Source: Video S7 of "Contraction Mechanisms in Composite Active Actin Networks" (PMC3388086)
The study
The authors mix purified proteins in a test-tube system, with no cells, to ask how the type of actin crosslinker affects what myosin-II motor filaments do to an actin network. Fascin makes polar bundles (filaments all pointing the same way); cortexillin-I crosslinks filaments in an apolar way. Actin and myosin-II are from rabbit skeletal muscle, fascin is recombinant human, cortexillin-I is recombinant Dictyostelium.

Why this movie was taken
It shows the composite network, with both crosslinkers and myosin-II, at low actin concentration: 3 µM actin, 0.5 µM fascin, 0.5 µM cortexillin-I, 0.1 µM myosin-II, with ATP kept constant, in a sealed chamber. Only actin is labelled (Alexa Fluor 488-phalloidin); crosslinkers and myosin are not visible. The colours look like an intensity scale (blue low, yellow to white high), but this is not stated. Single panel, confocal z-projections of 50 µm depth. The movie opens with a title card. The printed clock ends at 54:54, probably min:s; the frame interval is not stated. Scale bar 100 µm.

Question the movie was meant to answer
How, if at all, do the arrangement and movement of actin structures change over time when both crosslinkers and myosin-II are present?

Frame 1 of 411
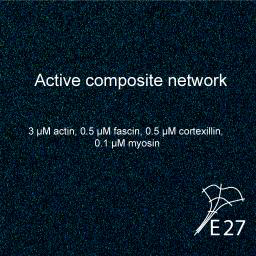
Purified actin, two crosslinkers and a motor are about to organise themselves without any cell to direct them. Actin monomers polymerise into polar filaments, which fascin packs tightly into stiff bundles with all plus ends pointing the same way, while cortexillin-I joins filaments regardless of orientation and can tie bundles to one another. Skeletal muscle myosin-II assembles into bipolar filaments whose heads use ATP to walk toward plus ends. When one motor filament grips two oppositely oriented actin structures, it slides them past each other; if crosslinks transmit that force, the network can contract, and if they are too sparse, it is more likely to rearrange or break into separate pieces. With 3 µM actin, one fascin and one cortexillin per six actins and one myosin per thirty, the experiment asks which outcome wins when both crosslinkers are present and ATP is held constant.

At this point actin shows no resolvable order: behind the title, the phalloidin signal is faint, grainy and nearly even, without bundles, clusters or gaps. That fits monomers and short, dispersed filaments early in assembly, probably before bundling, but signal this close to noise cannot prove it. Myosin activity cannot be judged from one frame.

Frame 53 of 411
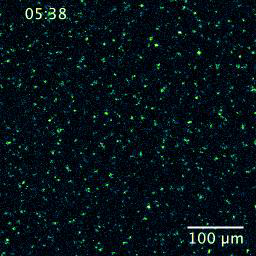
Actin is condensing from a dispersed pool into many small, separate clusters, after a lag of about three minutes and then quickly. The phalloidin signal stays nearly even to 03:18; faint specks appear throughout the field by 04:24, and by 05:38 they are compact foci up to about 10 µm across, many brighter than before, while the signal between them has dropped. That pattern suggests the clusters take up surrounding filaments, rather than new actin simply adding everywhere.

The lag probably reflects the time filaments need to nucleate and grow long enough for crosslinkers to hold several together. Myosin could then be pulling neighbouring filaments into the foci, with fascin and cortexillin-I stabilising them. Crosslinkers alone could also start short bundles at many sites, and with myosin unlabelled these frames cannot separate the two. No long bundles span the gaps, so force probably acts only locally so far; the field shows no large-scale contraction.

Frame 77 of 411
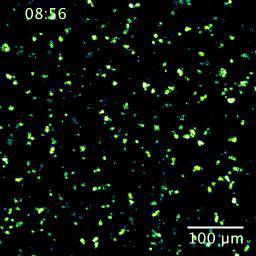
Actin first keeps adding to its foci and only then coarsens. About as many separate foci are present at 07:17 as at 05:38, but they are larger and brighter, while the signal between them falls almost to black. The clusters therefore probably gather filaments from their surroundings, although display scaling may exaggerate the depletion.

From then to 08:56 the number of foci drops by about a quarter and some aggregates reach 10 to 15 µm across, so joining now outpaces the formation of new clusters. Many aggregates are lobed, as expected if smaller foci had joined without fully fusing. In the right half, a small group of clusters draws closer together, while a bright aggregate nearby shifts roughly 10 µm between 08:23 and 08:56. Neighbours move in different directions, so uniform drift is not enough, and objects this large should diffuse only a few micrometres in that time. Myosin pulling through thin, unseen actin links is a likely cause, with crosslinkers holding the merged material together; local flow remains possible. Contraction stays local, producing separate aggregates with no visible continuous network.

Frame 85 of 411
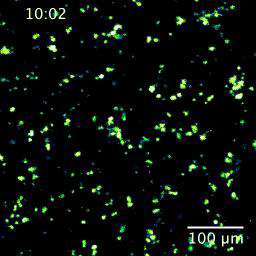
Actin coarsening has moved up a level: existing aggregates are now being drawn together in groups instead of only collecting loose material. At the right edge, three main masses spread over roughly 50 µm close to about 30 µm, while other groups gather near the top and centre of the field. The top group compacts from about 09:04 and the central one becomes a chain by 09:37. Each keeps distinct lobes, suggesting that crosslinkers hold the pieces together without their fully merging.

Convergence on several separate centres, with wider gaps opening between them, favours myosin pulling through actin links too faint to resolve, such as the dim material around the groups. Links this long would let contraction reach tens of micrometres, yet some neighbouring foci stay apart, so connectivity is probably patchy. Flow may add to the movement, and overlap in depth could exaggerate apparent contact.

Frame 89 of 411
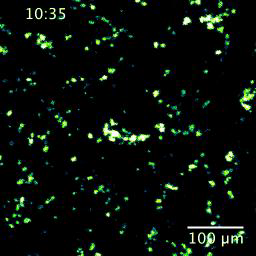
Actin contraction is now producing larger cohesive aggregates, led by the centre, where the loose chain and its neighbouring foci close into a brighter, nearly continuous arc about 80 µm long. The top-right cluster also condenses, while foci to the right of centre move up to about 20 µm toward a group below them that hardly shifts. Such convergence probably means myosin is shortening unresolved actin links, with the crosslinkers passing tension between clusters.

The right-edge mass tightens while travelling about 30 µm in 33 s, close to 1 µm/s, toward the field edge. A dim focus just below it barely moves, which argues against uniform flow and suggests a pull from actin outside the view.

The top-centre group does not keep the compact form reported earlier: it opens into a faint string of foci. Its links may have yielded or been stretched by competing pulls, but movement out of the imaged depth could also explain its dimming, as with several foci near the centre-right.

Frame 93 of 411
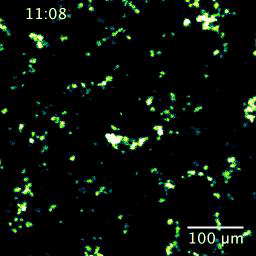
Actin now shows both sides of contraction: some aggregates compact while the connections between others stretch and part. In the central arc, the left arms fold into one dense mass, while the right half stays a lobed chain; the top-right cluster also tightens. In the lower right, an elongated aggregate lengthens by about 10:52, then splits into two foci roughly 15 µm apart, joining an arched row. Cortexillin-linked bundles probably slid apart or lost crosslinks where myosin's pull exceeded their strength, though overlapping pieces at different depths could also seem to separate.

Nearby, faint threads reach an aggregate at about 11:00 before it becomes more compact, which supports thin actin links as the force carriers.

The right-edge mass now moves about 20 µm along the edge, and the dim focus below it follows by about 10 µm. That weakens the earlier case against flow there. Many foci share this direction, so drift probably contributes, but unequal and opposing motions elsewhere still call for local pulling.

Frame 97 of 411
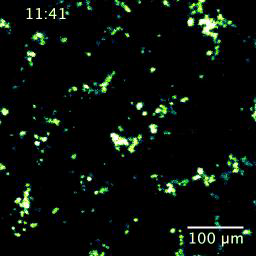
Actin again contracts and tears apart at once, and a connection can now be seen failing. In the lower right, the arched row rearranges from about 11:25, and by 11:33 an aggregate has stretched into a rod roughly 35 µm long. By 11:41 the rod has parted, leaving a gap of about 10 µm: one piece extends toward the cluster beside it, the other joins a brighter mass. Opposing myosin pulls probably overcame the crosslinks or slid bundled filaments apart; overlap in depth could mimic part of this.

Elsewhere the links hold. The central arc shortens from about 75 to 55 µm as both ends move inward, two groups at the lower left close into one elongated cluster, and the top-right mass gains branched arms from nearby foci.

Foci right of centre move up to about 30 µm toward the arc while the right-edge mass leaves in the opposite direction. Uniform drift cannot explain this divergence, which favours competing contraction centres, although non-uniform flow remains possible.

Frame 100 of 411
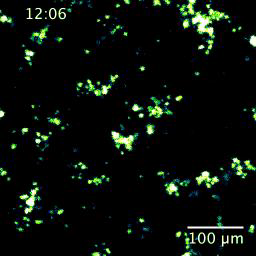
Actin aggregates are now consolidating internally more than they are tearing. In the central arc, the left mass and the right chain close the notch between them, and the arc shortens from about 55 to 50 µm. This is slower than before, as if myosin were working against denser, more heavily crosslinked material.

In the lower right, the parted rod does not rejoin. The arm left on one side fades and fragments while the adjoining mass rounds into a bright core, and its neighbour also gathers. That fits pieces retracting once they no longer pull on each other, though part of the fading may be movement in depth. The chain left of centre also rearranges: its rod-like arm breaks into separate foci as other foci draw in beside it.

Foci right of centre keep moving toward the arc, but only 5–10 µm. The top-right mass shifts similarly, and a bright mass enters from the upper right edge. This shared direction suggests some drift, yet the lower-left and lower-right clusters move the opposite way, so local pulling or non-uniform flow is still needed.

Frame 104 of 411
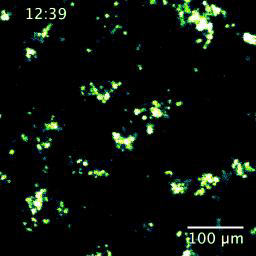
Actin is consolidating within groups while the gaps between contraction centres largely persist. Just above and to the right of the central arc, a loose group gathers into a bright core and an outlying focus moves about 9 µm toward the arc. The arc itself barely shortens, as though its dense crosslinking now resists myosin.

At the lower left, the main cluster folds in its arms while shifting about 12 µm inward, and foci above it descend 10–15 µm, some as a faint broken string, perhaps remnants of a link. Its neighbours below shift inward too, so local flow probably adds to the pull. Near the centre-left, a short chain jumps about 10 µm toward a neighbouring pair by 12:14, then stops. That burst fits a brief pull or sudden release of tension.

In the lower right, dim actin brightens and joins the middle cluster by 12:39. Movement into the imaged depth could explain this, making earlier fading weaker evidence for disassembly. Meanwhile the top-right mass moves away from the centre and gains brightness, so uniform drift remains insufficient.

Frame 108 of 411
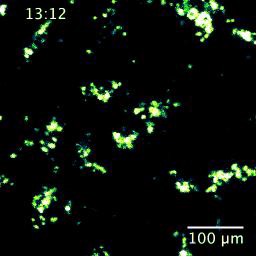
Actin contraction is again joining aggregates, while the central arc, still about 45 µm long, barely changes. In the lower right, the middle cluster moves roughly 15–20 µm and closes the gap to its right-hand neighbour, which hardly shifts, forming a chain about 90 µm long. Dim actin lay in that gap beforehand, probably a link that myosin shortened. The left cluster follows by only about 10 µm and remains separate, so connectivity there is weaker.

Left of centre, a pair of foci connects to the rod below it by about 12:56 and becomes a compact tuft with faint threads. The rod's near end then rises with it while the far end lags, the pivot expected if tension acts through one attached end.

At the lower left, a trio condenses into one bright focus, but the main cluster opens slightly. This whole neighbourhood, including isolated foci, shifts 10–20 µm inward together. Local flow therefore probably explains more of that travel than pulling does, and it may also assist the lower-right closure.

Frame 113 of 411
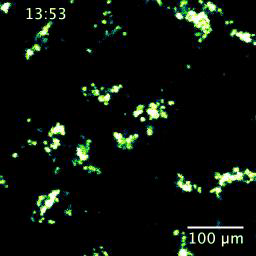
Actin is consolidating more within aggregates than between them. In the top-right mass, the dark gap fills and two main lobes join into one dense core. At the upper left, a pair of foci merges while the cluster above compacts, as expected if myosin still shortens crosslinked actin at close range. The central arc remains almost fixed.

Left of centre, the tuft brightens quickly, mostly by 13:37, but grows larger instead of shrinking. Contraction alone does not explain this, so actin probably also enters from beyond the imaged depth. The rod below separates from the tuft by about 13:37, shortens and dims; its link has probably given way, weakening the idea of a lasting pivot.

In the lower right, the chain thickens as its inner end moves about 10 µm toward the field edge. The left cluster follows by only about 5 µm, staying separate despite small foci between them. Meanwhile the chain above centre loosens into foci, so connections remain patchy. Drift at the lower left has slowed to a few micrometres.

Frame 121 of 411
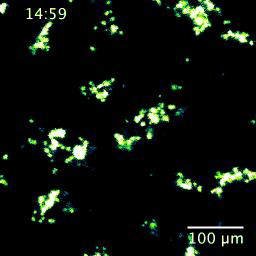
Actin contraction has become mostly local: a few clusters still compact while the central arc, lower-left cluster and lower-right chain barely move. The tuft left of centre shows it best, rounding by 14:18 into a bright core about 25 µm across. Meanwhile the rod below it fades to faint threads, so myosin may have reeled in some of its actin, though the rod may also have left the imaged depth.

From 14:02 a dim bridge appears between the tuft and the cluster on its left, and by 14:18 it is a row of foci. The two barely approach each other afterward, so this link probably bears tension without shortening, or the resistance at each end balances the pull.

At the upper left, the lower foci move roughly 15–20 µm toward the cluster above, mainly after 14:35, and join it. Above centre, the right arm thins and folds inward.

An isolated focus at the far left drifts about 17 µm outward while nearby foci stay put. A dim cluster appears abruptly at the lower centre by 14:59, too quickly for local assembly, so it probably entered from another depth.

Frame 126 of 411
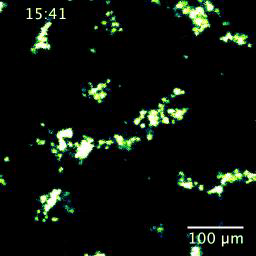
Actin contraction is linking aggregates over longer distances again. The tuft left of centre and its left neighbour hardly move until 15:24, then jump most of a roughly 10–13 µm shift toward the central arc by 15:32. Small foci behind them follow by up to 20 µm, whereas the arc stays fixed. This short burst, near 1 µm/s, fits tension delivered through a link to a well-anchored arc, though local flow could carry the group too.

Dim actin appears beside the tuft at 15:24 and becomes a row of foci reaching almost to the arc at 15:32, making a nearly continuous chain about 150 µm long. Above and to the right of the arc, a dim patch brightens into an arm over the same period. Such rapid gains probably mean the contracting network pulled actin into the imaged depth, not that new bundles assembled.

The earlier bridge between tuft and neighbour now shortens by a few micrometres, so it was not simply holding tension. Above centre, the cluster also compacts, folding in its right arm.

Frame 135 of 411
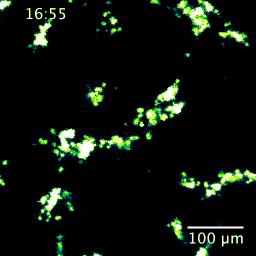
Actin is concentrating beyond the end of the long chain, in the group above and to the right of the central arc, instead of closing the gap between them. The upper of this group's two outer clusters fills in sharply between 15:49 and 16:05, and by 16:55 is a dense mass about 50 µm long, with the cluster below it brightening too. Actin drawn in from other depths, then compacted by myosin, would explain both. The loose foci between this pair and the arc meanwhile dim, open apart and shift a few micrometres upward after 16:38. The arc itself, now the end of the tuft's chain, keeps its signal and moves only a few micrometres, so it still looks well anchored. The tuft also creeps only a few micrometres, and the gap from its chain to the loose foci persists.

In the lower centre, a dim cluster brightens, elongates and travels about 30 µm, near 0.4 µm/s. Its faint tail points toward the bright mass at the bottom edge, suggesting a link, but that mass shifts the same way, so flow may contribute. A column of actin emerging at the lower left from 16:30 probably entered from another depth. The upper-left and above-centre clusters keep compacting.

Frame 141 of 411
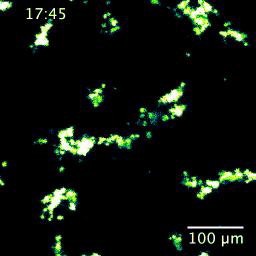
Actin contraction now includes movement in depth: the loose foci between the central arc and the dense pair beyond it seem to be leaving the imaged volume. They weaken gradually, then fade sharply between 17:36 and 17:45, as does the small focus separating them from the arc. These foci stay nearly in place while dimming, and the arc, like most other clusters, keeps its brightness, so bleaching or general disassembly is unlikely. The dense pair shifts about 7–10 µm away from the arc, so the foci may be pulled out of depth or their links may be yielding.

In the lower right, the left cluster and the chain's inner end approach each other by several micrometres as the chain's lower arm elongates. Such opposing motion fits local myosin pulling better than drift, and suggests the left cluster is becoming connected after long staying separate.

At the lower left, actin fills in the right arm, mostly after 17:28, making a hook; some probably came from another depth. The lower-centre cluster dims and moves about 20 µm toward the bottom edge, where the bright mass is also leaving view, so a link or flow both remain possible.

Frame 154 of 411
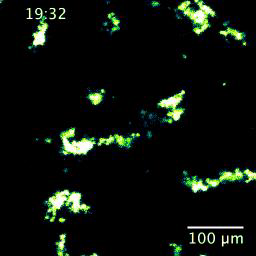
Actin contraction is closing gaps that persisted for minutes. In the lower right, the chain's lower arm swings up about 10–15 µm between 18:18 and 18:34 and joins the left cluster, making one chain about 130 µm long to the field edge. The preceding approach, then this quick closure, probably reflects myosin tightening a link that crosslinkers now secure. Left of centre, the tuft and its neighbour close inward and fuse into one dense mass, with the bridge between them filling in; a small focus behind follows by about 12 µm. The cluster above rounds up, mostly by 18:18.

The loose foci beyond the central arc almost disappear by 18:18, while the arc holds its place as the end of the tuft's chain. The dense pair beyond them tightens and moves back about 10 µm, ending slightly closer to their remnant. That weakens my earlier suggestion that their links were yielding and favours loss in depth.

At the lower left, a spur appears dimly at 18:18, then brightens and extends outward, probably actin arriving from another depth. The cluster and the column below shift inward together, so local flow still contributes.

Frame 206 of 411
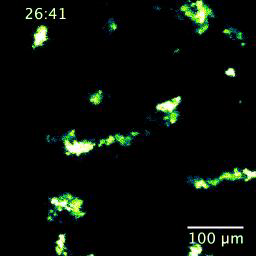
Actin contraction has largely stalled. Over seven minutes, the long lower-right chain and the chain joining the tuft to the central arc hardly change shape, and the gap between the arc and the dense pair beyond it persists. Dense, crosslinked aggregates probably resist myosin, while few links remain between them to shorten; constant ATP makes fuel exhaustion less likely. In fascin–myosin gels at high ATP, large aggregates likewise escape disruption and connectivity falls as they collect material (PMC3162599).

Slow internal compaction continues. The lower-left hook narrows from about 82 to 69 µm as its arms draw together, and the upper-left cluster loses its thin tip and rounds up. The dense pair creeps about 7 µm toward the chain, perhaps through a weak link.

A cluster at the bottom edge brightens and travels about 35 µm, mostly by 23:07, then nearly stops. On the right, a compact focus appears faintly at about 21:44, brightens in place for roughly two minutes, probably as it enters the imaged depth, and then creeps about 15 µm. Several stationary aggregates dim to a similar degree with little change in shape, so bleaching is plausible, though gradual settling out of depth or actin loss could also contribute.

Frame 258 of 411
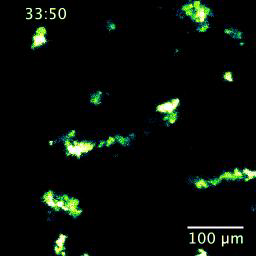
Actin stays arrested between aggregates and shows only small, local changes over seven minutes. The lower-right chain and the gap from the central arc, at the end of the tuft's chain, to the dense pair beyond it barely change, so crosslinks probably hold these shapes without myosin shortening them.

The lower-left cluster is the main exception. Its dim lower spur fades from 27:55, then an upper-left lobe about 15 µm across appears between 29:27 and 29:43 and persists. Assembly this abrupt is unlikely with so little visible actin nearby, so the cluster probably tilted or drew in actin from another depth, perhaps after a link yielded.

At the chain's outer left end, a diffuse smear becomes a compact focus by about 31:30, consistent with residual local contraction. The chain's opposite tip fades by 30:16. The isolated focus on the right creeps about 8 µm, far slower than the earlier bursts, and the bottom-edge cluster slips partly out of view. Several small, dim aggregates fade in place; bleaching may contribute, but gains elsewhere and unequal dimming mean it cannot explain every change.

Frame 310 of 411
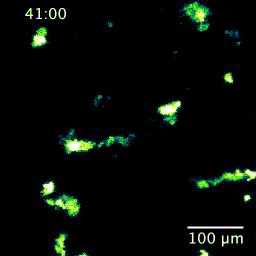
Actin's arrest is incomplete: some aggregates still compact, and one connection fails. At the lower left, the recently appeared upper-left lobe begins separating by 35:05 and moves up to about 15 µm away by 37:25. It becomes a bright, compact focus, then stays put while the rest of the cluster hardly shifts. Each part probably contracted toward its own centre until the crosslinked neck slipped or tore. An unseen pull from above or tilting in depth could also contribute.

The outlying focus at the tuft's left end is drawn in and loses its distinct form by about 37:25, as the tuft's ragged lower edge smooths into a rounder core. This supports residual myosin pulling along the faint connecting actin, although some dimming may reflect loss in depth.

On the lower right, a dim focus moves inward about 20 µm and brightens, mostly by 38:39, probably entering from another depth and perhaps compacting. Long chains remain almost fixed. Dim aggregates keep fading, though one above the tuft loses most of its signal by 35:05, too abruptly for steady bleaching alone.

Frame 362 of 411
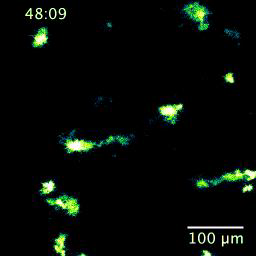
Actin remains arrested over most of the field, but myosin can probably still pull small, weakly held pieces. The compact focus below the lower-right chain stays put until 42:14, stretches toward the chain by 43:20, and has moved about 15 µm by 44:34, near 0.1 µm/s. It then nearly stops, short of contact, and becomes two-lobed by 46:55. The stretching and the stillness of its neighbours favour a pull through an unseen actin link over flow or diffusion, while the chain, heavier or better anchored, does not yield. This makes my earlier reading of the focus as mainly entering from another depth incomplete: it probably was also being pulled.

Slow compaction continues elsewhere. At the upper left, two lobes blend into one mass, and the dense pair beyond the central arc shortens from about 45 to 38 µm as its upper arm drops. The separated lower-left lobe does not rejoin. Thin, dim actin, including the tuft's arm and the remnant above it, keeps weakening in place, consistent with bleaching or slow actin loss.

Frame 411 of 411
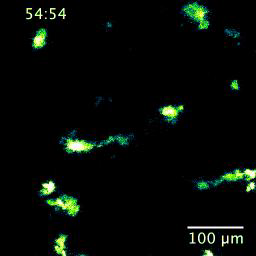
Actin ends the movie as separate, mostly arrested aggregates, but occasional local tension still moves small pieces. The isolated focus at the right, which had only crept before, shifts about 5 µm by 50:38, loses half its signal at 50:54, then jumps about 15 µm, largely back the other way, by 51:02 and stays put. Its distance from the dense pair beyond the central arc hardly changes, and its neighbours hold still. A slow pull followed by a snapped link and recoil, partly out of the imaged depth, fits this best; steady flow or bleaching fits such abruptness poorly.

Below the lower-right chain, the two-lobed focus swings upright and moves about 5 µm closer, nearly touching it, so the pull suggested earlier probably persisted. Its quickest turn comes at about the same moment as the jump some 200 µm away, so a brief disturbance of the chamber cannot be excluded. The long chains and the gap between the tuft's chain and the dense pair stay unchanged.

Overall, early clustering gave way to merging, tearing and then slow compaction. Myosin probably drove local contraction that crosslinks preserved, while connections were too patchy to gather this field into one mass.

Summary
Purified actin, gathered by crosslinkers and probably pulled by myosin-II, passed from a dispersed pool to separate, mostly arrested aggregates. Fascin is known to bundle filaments with the same polarity, and cortexillin-I to join filaments in any orientation. Such links can carry the force of myosin, which uses ATP to slide filaments.

Actin stayed nearly even to 03:18, then condensed into many small foci by 05:38. These grew at nearly constant number to about 07:17, as the signal between them fell nearly to black, and then began to merge. From about 08:23 to 19:32, foci converged into larger clusters and chains, in bursts of up to about 1 µm/s, most often between 10:02 and 12:06. Some links failed: a stretched rod parted between 11:25 and 11:41. Others closed late, joining the lower-right chain around 18:34. Drift and movement in depth contributed.

After about 20 min, most large aggregates hardly travelled. They slowly compacted and dimmed to 54:54, while small pieces occasionally moved or detached. Patchy connections probably kept contraction local, and crosslinks probably preserved its products.

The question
Yes: arrangement and movement both change greatly. Actin goes from uniform (frame 1, to 03:18) to many foci (frame 53), then to fewer, larger, lobed clusters and chains (frames 93, 113 and 154) separated by empty gaps. Movement is fast, uneven and often divergent between about 8 and 20 min, then nearly stops (frames 206–411), without the field gathering into one mass.

The paper's companion movies help with the crosslinkers. With cortexillin-I and myosin but no fascin, actin also forms compact foci, but they hardly travel: about 1% of tracked moves exceed 5 µm in 8 s, against about a quarter here at the peak. With fascin and myosin but no cortexillin-I, long bundles appear later and join into a network. The composite therefore starts like the cortexillin-I sample and then makes long-range moves, which suggests that fascin bundles supply longer links. Those samples had 1 µM of one crosslinker instead of 0.5 µM of each, and each shows one field. This movie alone still cannot separate myosin contraction from crosslinker-driven clustering, flow or movement in depth; that needs matched samples lacking myosin.

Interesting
1. Most large aggregates stop travelling after about 20 min although ATP is kept constant. Dense crosslinking, lost connections or attachment to the chamber could stall them. In fascin–myosin gels at high ATP, large aggregates resist disruption and connectivity drops as they collect material (PMC3162599), and a companion composite droplet with 10 µM actin and more crosslinker does contract as a whole, so sparse connections are a good candidate. The arrest is clear, its cause uncertain. Labelling myosin, cutting aggregates with a laser to see whether they recoil, and changing the surface coating would help separate these.

2. Small pieces move in isolated steps long after arrest: one stretches and moves about 15 µm toward the lower-right chain (42:14–44:34), and another creeps about 5 µm, then jumps about 15 µm largely back within seconds (50:38–51:02). Hidden links may store tension and then slip or snap. I am moderately confident. Faster imaging of the full depth, with tracer beads to measure flow, would test it.

3. Thin arms and small aggregates fade while often keeping their shape, and dense cores dim less evenly; one cluster above the tuft loses more than half its signal in a single step at 34:48. Bleaching may explain part, but not such a step or the unequal losses, and the companion fascin movie holds a steady total signal in its last quarter hour, though its illumination may differ. Movement out of depth, phalloidin loss or myosin-driven filament breakage, which is known on membrane-bound actin (PMC3545444), could also be responsible. Varying light exposure, using directly labelled actin, imaging a deeper stack and adding a myosin inhibitor would distinguish them.

